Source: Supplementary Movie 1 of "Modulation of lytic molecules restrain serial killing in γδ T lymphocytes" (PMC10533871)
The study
The authors expand Vγ9Vδ2 T cells from healthy donors' blood with zoledronate and IL2, put them with tumour cells in microwells, and film single cells to ask whether and how they kill.

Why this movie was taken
It gives examples of the reporter assay. Targets are A498 kidney carcinoma cells carrying two reporters, both kept out of the nucleus at rest: mCherry (presumably shown red) is freed by granzyme B, GFP (green) by caspase-8, downstream of death receptors; once freed, each can enter the nucleus. Overlap looks yellow. γδ T cells are unlabelled; arrows mark them at first. Rows a and b are separate examples (b starts about 11 s into playback), with the authors' own classification printed at left. Left, brightfield; right, fluorescence. Wide-field, 10x, one image every 3 min; printed clock, apparently h:min:s; playback is slowed in places. Wells are probably the 80 µm ones. Days of expansion and HMBPP (phosphoantigen) treatment are not stated.

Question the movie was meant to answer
What happens to each target cell and to its two reporter signals, where and when, relative to contact with a γδ T cell?

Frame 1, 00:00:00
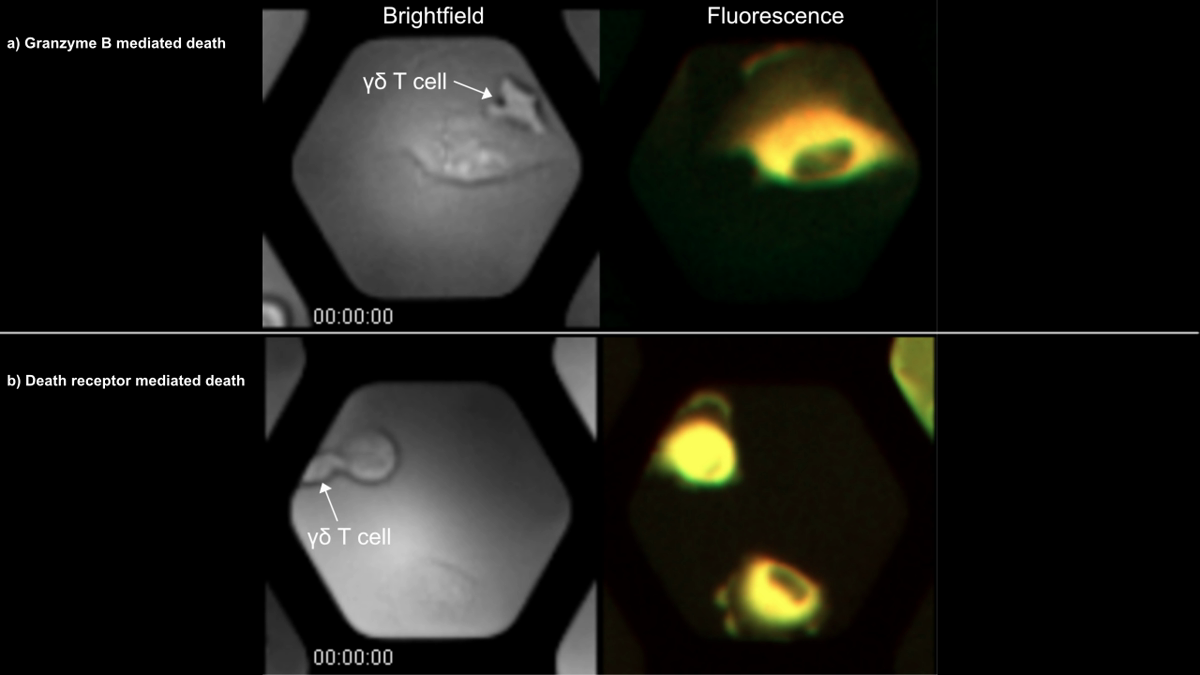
Vγ9Vδ2 T cells can kill a tumour cell after contact in two ways. They can secrete perforin and granzymes across the contact, so that granzyme B enters the target's cytosol, or they can engage death receptors with ligands such as FasL or TRAIL, which activates caspase-8. The A498 targets carry a sensor for each route: granzyme B frees mCherry and caspase-8 frees GFP, and either can then enter the nucleus. The experiment asks which protease acts first, and how long after contact.

In row a, the target looks alive and uncleaved: it is spread and adherent, and both reporters fill its cytoplasm around a dark nucleus. Its thin lamella, dim with reporter, reaches the well wall, and the γδ T cell, irregular in outline as crawling lymphocytes are, already lies over it. It has not reached the thick cell body, but membrane contact is likely, so time zero need not precede first touch here.

In row b, a γδ T cell is also already against one target, so the clock does not mark first touch. That target is rounded and its nucleus is barely discernible. In wide field, bright cytoplasm above and below would hide the nucleus of a rounded cell, so this is not evidence of cleavage; loose attachment, mitosis or early injury could explain the rounding. The second target, away from the T cell, still excludes both reporters from its nucleus and serves as a useful within-well comparison. The offset mCherry and GFP fringes are probably channel misregistration, not local cleavage.

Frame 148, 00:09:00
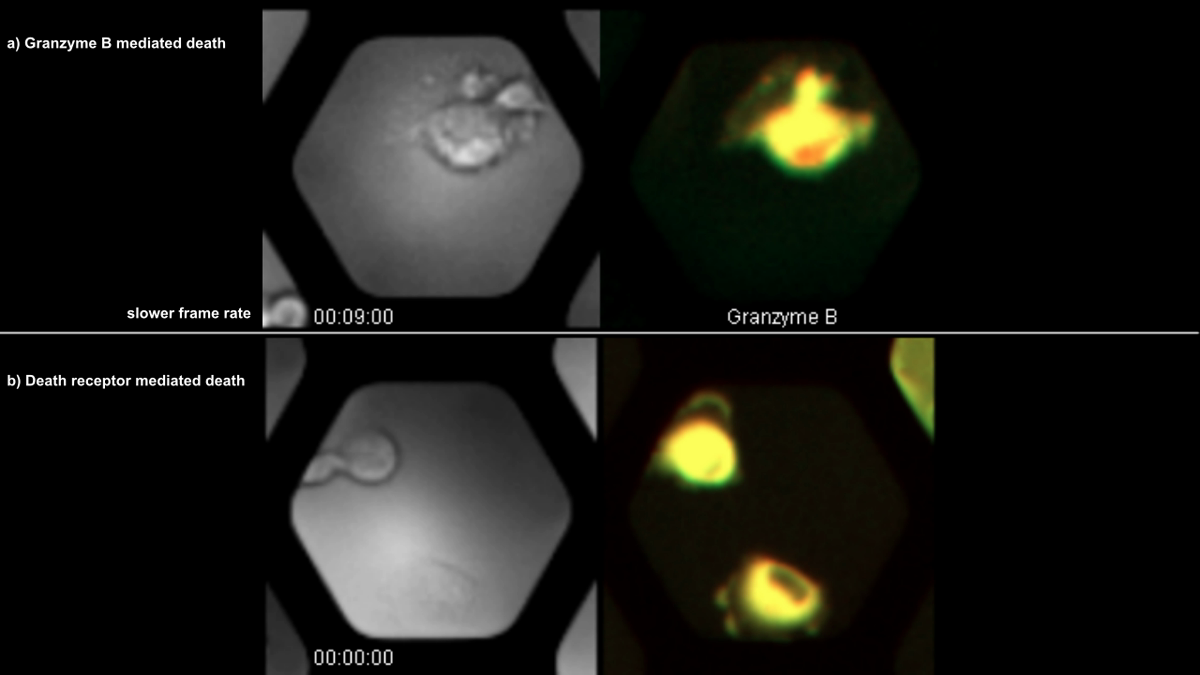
In row a, the γδ T cell delivers active granzyme B to its target within minutes of engaging it. By 3 min the T cell, which already lay over the target's thin lamella, has rounded up against it and makes a dark dent in its labelled cytoplasm. mCherry is by then already entering the nucleus: it rises from about 0.3 of the cytoplasmic level at time zero to 0.5 at 3 min and nearly 0.8 at 6 min, while GFP stays near 0.35. A bright, target-derived bleb has appeared beside the T cell by 6 min. The target is still spread, so granzyme B cleavage precedes the cell's collapse by about 6 min. Freed reporter takes only about a minute to cross into the nucleus [PMC6092488], so delivery had probably begun between the first two images.

The local bleb is probably a response to perforin pores and calcium influx, as in other cytotoxic lymphocyte attacks. By 9 min the target has contracted, turned granular and blebbed, probably through actomyosin contraction and loss of adhesion. Its nucleus remains enriched in mCherry, with no clear caspase-8 signal, although rounding makes GFP harder to judge. Blebbing shows severe injury, but not yet membrane rupture.

Row b is paused at time zero.

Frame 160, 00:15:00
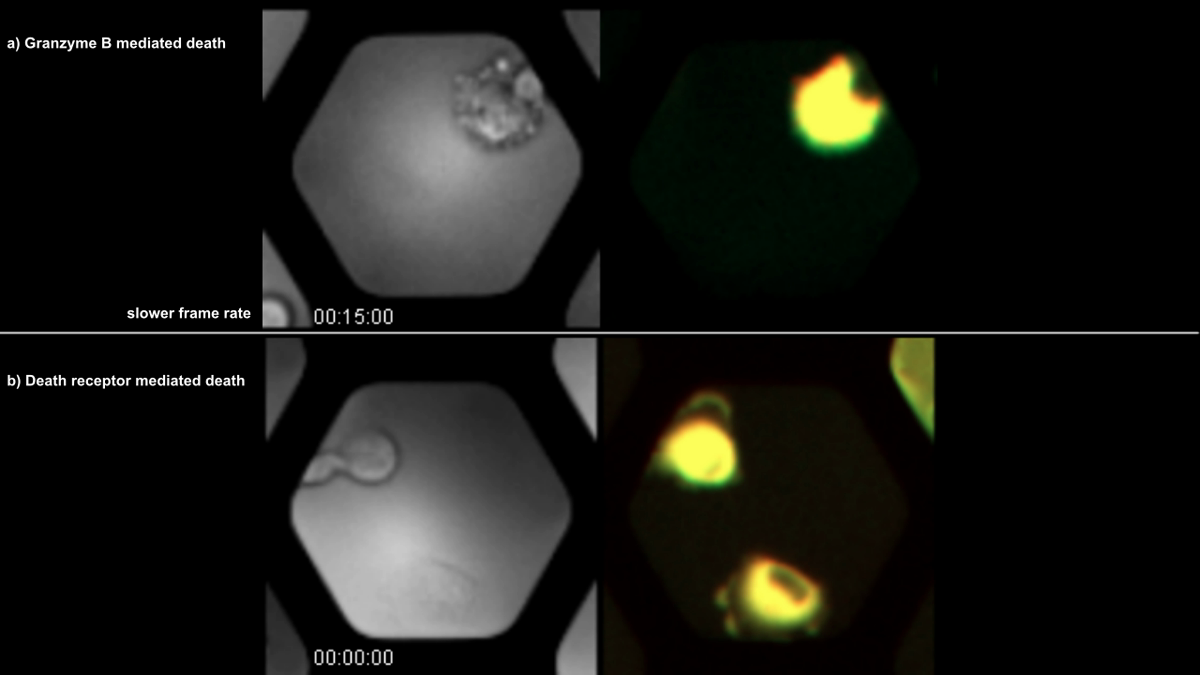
In row a, the target finishes its collapse while the γδ T cell stays attached. At 9 min it still had faint, thin extensions of spread cytoplasm. By 12 min these are gone, and by 15 min the target is a compact, blebbed ball drawn up around the T cell, which still makes a dark notch in its fluorescence. Cortical contraction with loss of substrate adhesion probably drives this, downstream of granzyme B and the caspases it can activate.

The target remains brightly fluorescent, so its membrane has not yet leaked much of its reporter protein; this fits an apoptosis-like death better than immediate lysis. The mCherry-rich nuclear patch shrinks by 12 min and is lost in uniform overlap by 15 min. That does not mean cleavage reversed: the thicker, saturated cell probably hides the nucleus, although GFP entering it, through later caspase-8 activity or a leaky nuclear envelope, cannot be excluded.

Row b is still paused.

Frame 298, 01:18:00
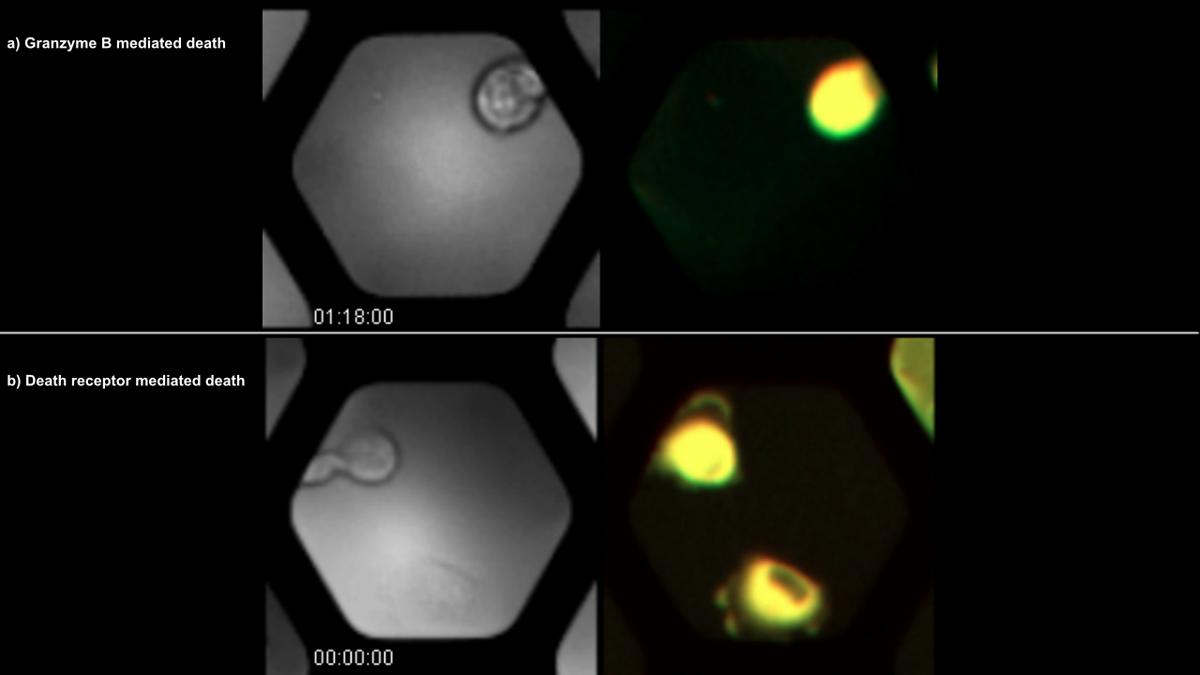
In row a, the dying target moves from violent blebbing into a quieter, condensed state. It is still ragged at 18 min, contracts further by 30 min and still carries large knobs at 36–39 min; only around 45 min does it become a smooth-edged ball. Its projected area falls by roughly a quarter between 18 and 42 min, then creeps up by about a tenth by 78 min, either from slight swelling or because the rounded cell spreads over its neighbour. Bleb retraction as cortical contraction runs down, perhaps with ATP depletion, probably explains the smoothing; it is not recovery, since the target never respreads.

Through 78 min the target stays brightly fluorescent, so no gross rupture has released its reporters, although saturation could hide a modest leak. Prolonged retention favours apoptosis-like death, with any secondary necrosis still to come.

The γδ T cell appears to remain lodged between the target and the well wall. Its dark notch becomes shallower, probably as the rounded target overlaps it. Confinement could keep them together, so this does not prove a lasting synapse. The nucleus remains unreadable, leaving later caspase-8 activity unresolved. Row b is still paused.

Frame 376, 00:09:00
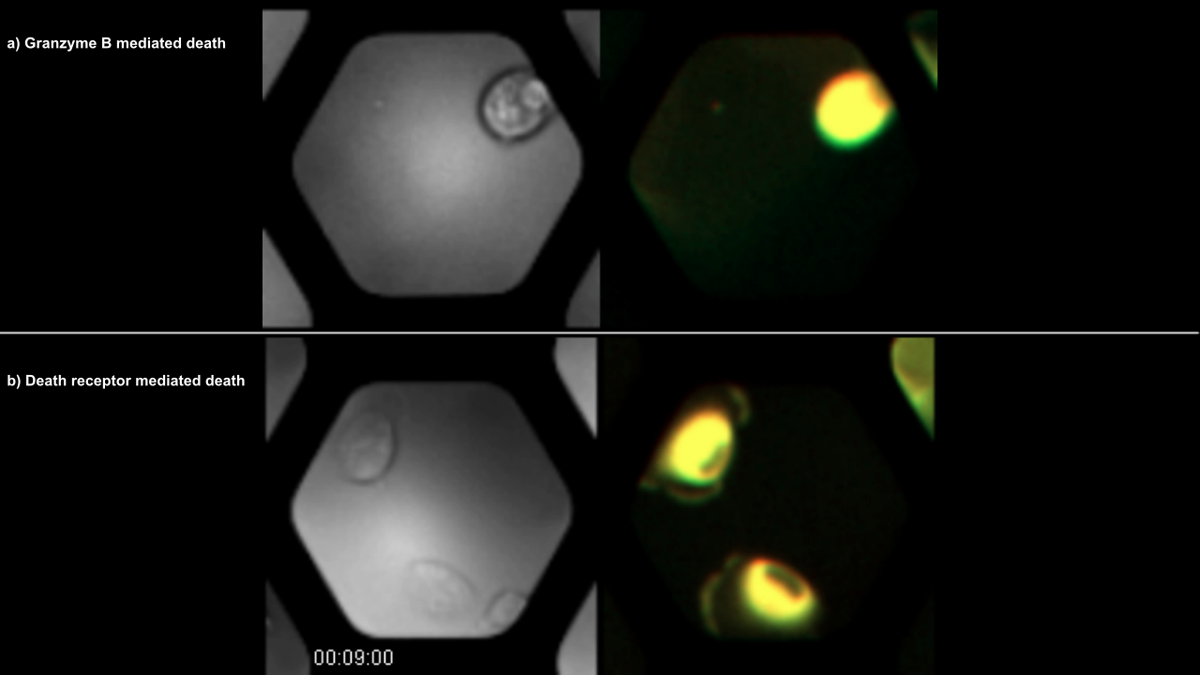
In row b, the first target survives its initial γδ T-cell contact without a visible nuclear signal from either reporter. The T cell has already left it by 3 min and lies lower along the well wall. By 9 min the target has flattened and extended thin, curved lamellae, and a dark nucleus is now visible, so neither granzyme B nor caspase-8 has released much reporter. This weakens my earlier suggestion of injury; the rounding was reversible, perhaps recent division or incomplete attachment.

A T cell, probably the same one, next visits the second target: at 6 min a lobed cell runs along its wall-side margin, where contact is likely, and at 9 min it sits at the target's end. That route means steps of roughly 8–12 µm/min, plausible for a searching lymphocyte that touches a target and moves on. The second target still excludes both reporters from its nucleus while its margin remodels.

In row a, the dead-looking target stays rounded and bright through 90 min, where its sequence stops, so gross leakage never appears.

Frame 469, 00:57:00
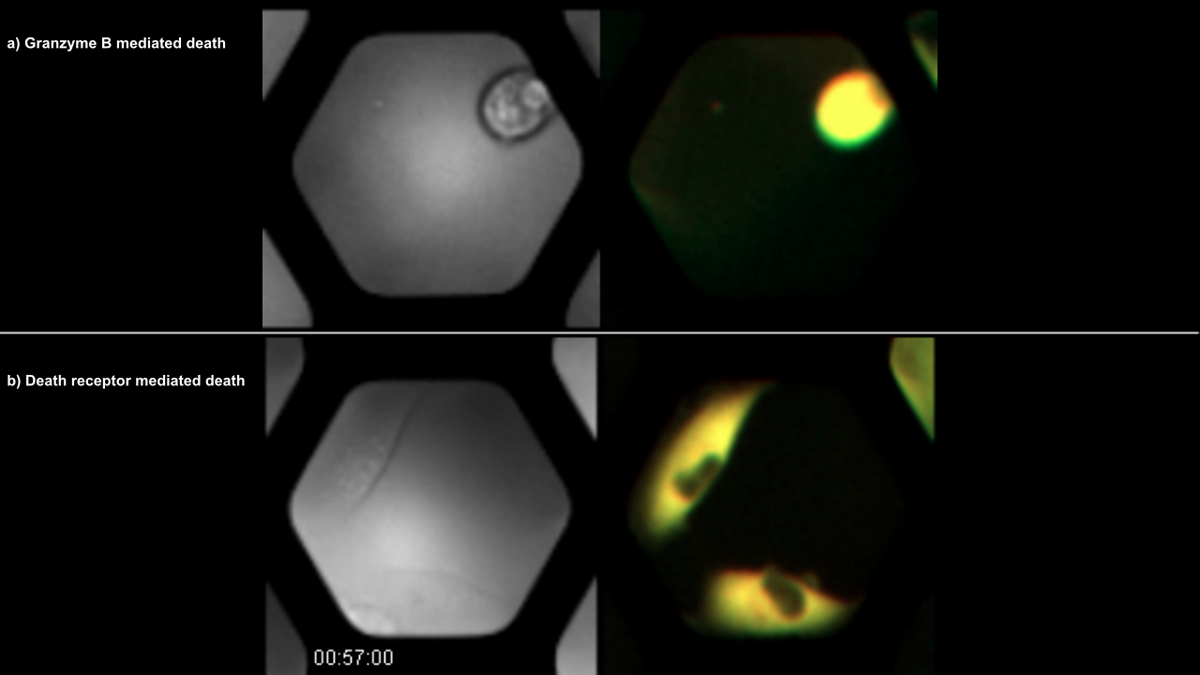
In row b, both targets remain healthy and keep spreading while the γδ T cell patrols around them. Their nuclei become clearer dark areas as the cytoplasm thins, so neither granzyme B nor caspase-8 has detectably released its reporter by 57 min. The first target stretches along the well wall and pulls its free side into a straight edge, probably under actomyosin tension between adhesions. The second extends along the adjacent floor-side wall, still putting out small, changing lamellae. Spreading at this pace fits recovery from recent seeding or division, and argues further against early injury to the first target.

A small unlabelled cell, probably the same T cell, passes the first target's wall side at 18 min. It returns to that target's tip at 48 min, overlaps its upper part at 51 min and reaches its lower, wall-side end by 54 min, then lies beside the end of the second target by 57 min. The second visit is thus at least 6 min of mobile contact, scanning the cell's length without stopping. It has not triggered the rapid granzyme B response seen in row a; death-receptor signalling could still be absent or below the reporter's threshold.

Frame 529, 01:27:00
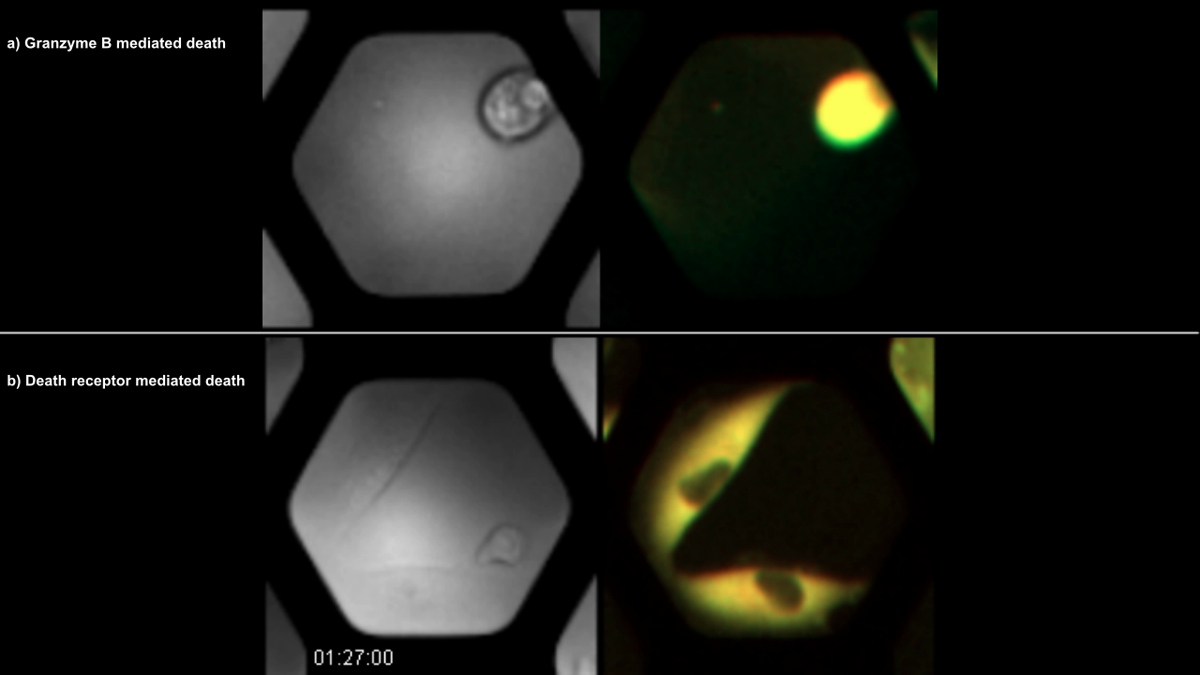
In row b, the γδ T cell keeps searching, slowing whenever it meets a target, and neither target has yet answered with visible protease activity. What looks like one T cell circles the bare side of the well at roughly 13–15 µm/min, then reaches the first target's tip by 66 min and creeps along its wall side through 75 min at only 3–7 µm/min. It is at the second target's wall side at 78 min, on its end at 81 min, and over its body beside the nucleus at 84 min, where it has slowed to about 2 µm/min. These are contacts of several minutes, long enough for death-receptor engagement and, in row a, long enough for granzyme B; but the cell moves on, so no lasting synapse forms.

Both nuclei remain dark, so any caspase-8 activity is below detection. The targets keep spreading until their ends meet at the well corner. The second target's small, rounded edge protrusions come and go and are gone by 87 min, so they are probably normal ruffles or blebs, not death blebbing.

At 87 min the T cell sits just off the second target's far end, which has become ragged and notched. This could be local retraction or T-cell indentation; one frame cannot separate them.

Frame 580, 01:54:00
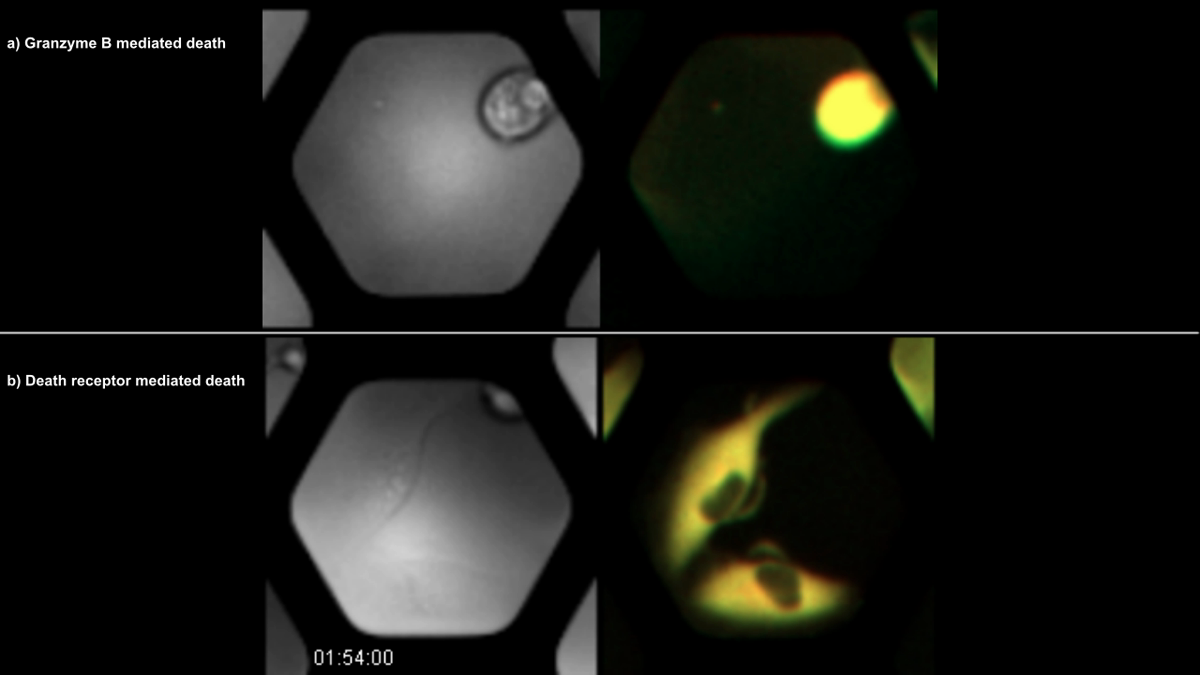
In row b, the targets switch from spreading to local retraction and ruffling, still without visible release of either reporter. The second target's ragged end persists at 90 min, after the γδ T cell has moved to the far wall, then smooths as that end withdraws. This favours retraction over simple T-cell indentation, though contact may have provoked it. The targets' touching ends also part, and the first target's upper arm thins into a narrow tail.

What is probably the same T cell reappears along that arm's wall side at 99 min, overlaps the arm by 108 min as a lobed, crawling cell, and has left by 114 min. The thinning began before this visit, so the T cell need not have caused it. By 114 min, thin looped margins project beside both nuclei, probably ruffling lamellae, although early blebs are possible. Both nuclei remain dark, so even this longer encounter has produced no detectable granzyme B or caspase-8 activity.

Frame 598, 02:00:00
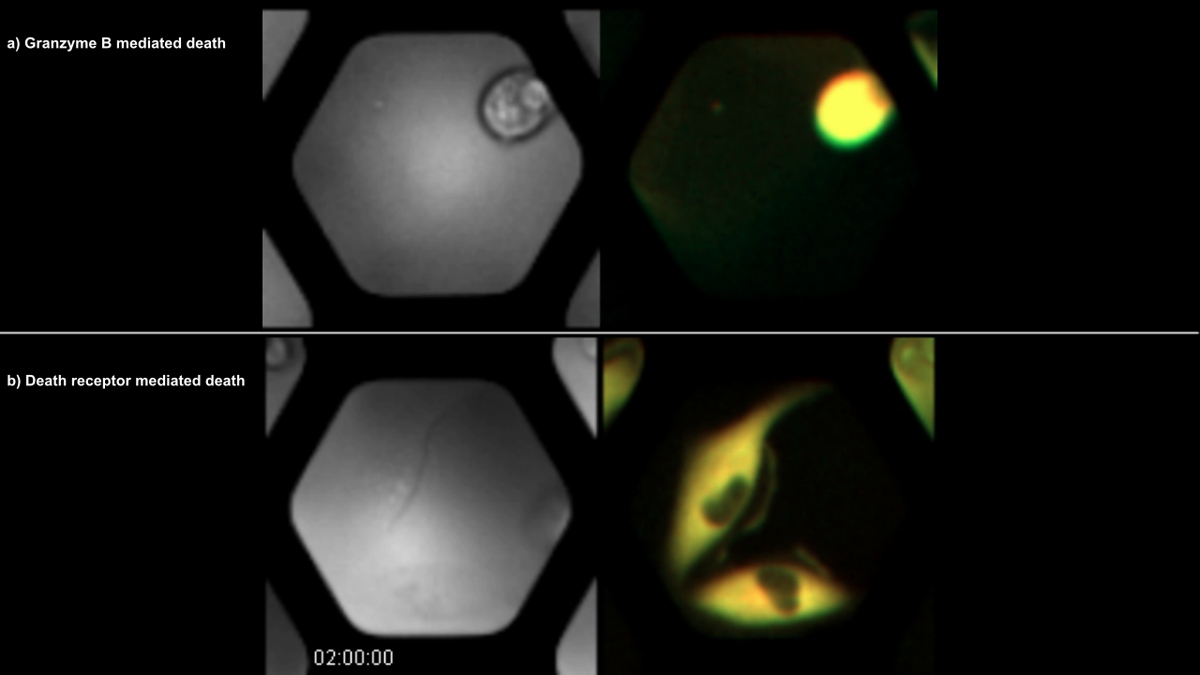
In row b, the γδ T cell leaves both targets and goes on searching along the bare far wall, so the overlap with the first target's arm has not led to a stable synapse. It moves down that wall to the side corner at roughly 5–7 µm/min, assuming an 80 µm well, slower than its earlier steps. By 120 min it is low in contrast, probably flattened or out of focus.

The targets meanwhile remodel their free edges without any T cell beside them. The first target's looped margin lengthens along its inner side, while the second's arch flattens into a slender oblique rim farther along the cell. Thin margins that elongate and shift over 6 min fit lamellar ruffles, probably actin-driven, and make my early-bleb alternative less likely. Both cells keep broad attached bodies and dark nuclei, so neither protease has released detectable reporter 12 min after the overlap; slow or subthreshold caspase-8 signalling remains possible.

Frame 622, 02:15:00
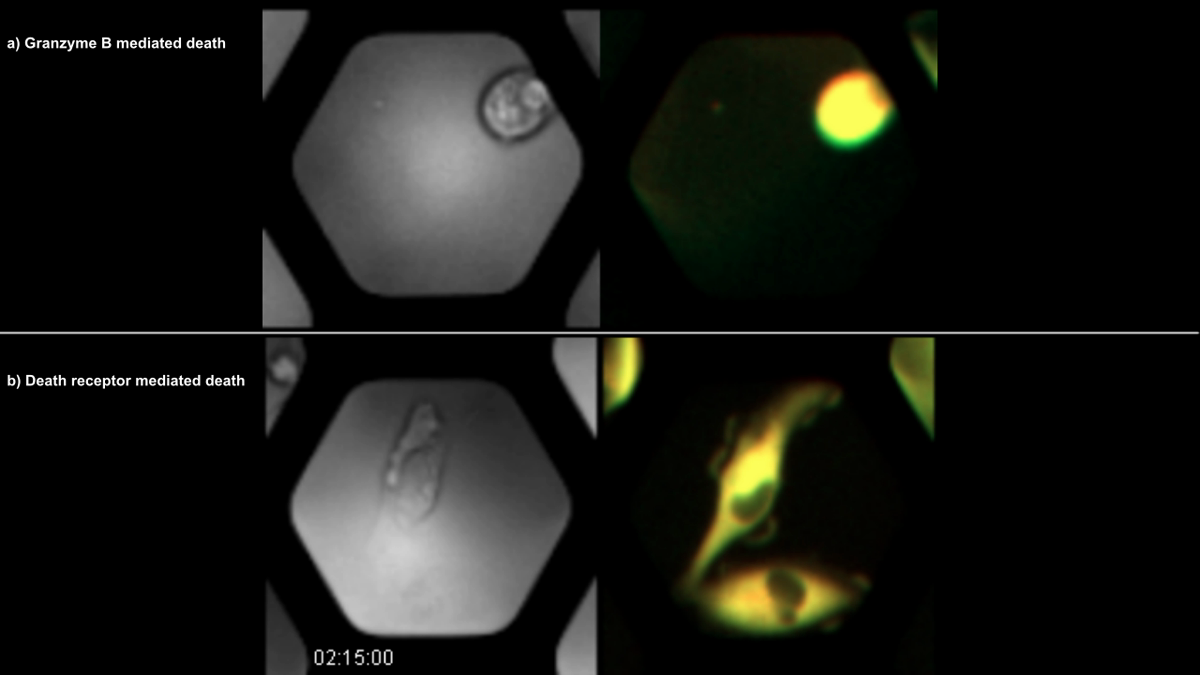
In row b, the first target contracts off the well wall, and a γδ T cell then crawls along its length without triggering visible protease release. By 123 min the target's wall-side flank has drawn in, leaving a spindle. The T cell then visible lies at the wall side of the second target, so contact at that moment did not cause this retraction. If it is the cell seen at the side corner at 120 min, it moved at about 18 µm/min, faster than any earlier step, so it may be another T cell. Later the cytoplasm above the nucleus brightens, probably because it thickens as the cell pulls together.

The T cell pauses by that wall until 126 min, overlaps the first target's lower arm by 129 min, passes beside the nucleus at 132 min and lies along the upper arm by 135 min. This is another unhurried contact of 6 min or more, at roughly 5–6 µm/min, much like the earlier passes along this target. Its lobed, moving outline suggests scanning rather than a fixed synapse, though death-receptor engagement remains possible.

Looped margins switch sides on the first target and fade from the second's free edge, fitting ruffles. Both nuclei remain dark, so the contraction is not yet evidence of apoptosis.

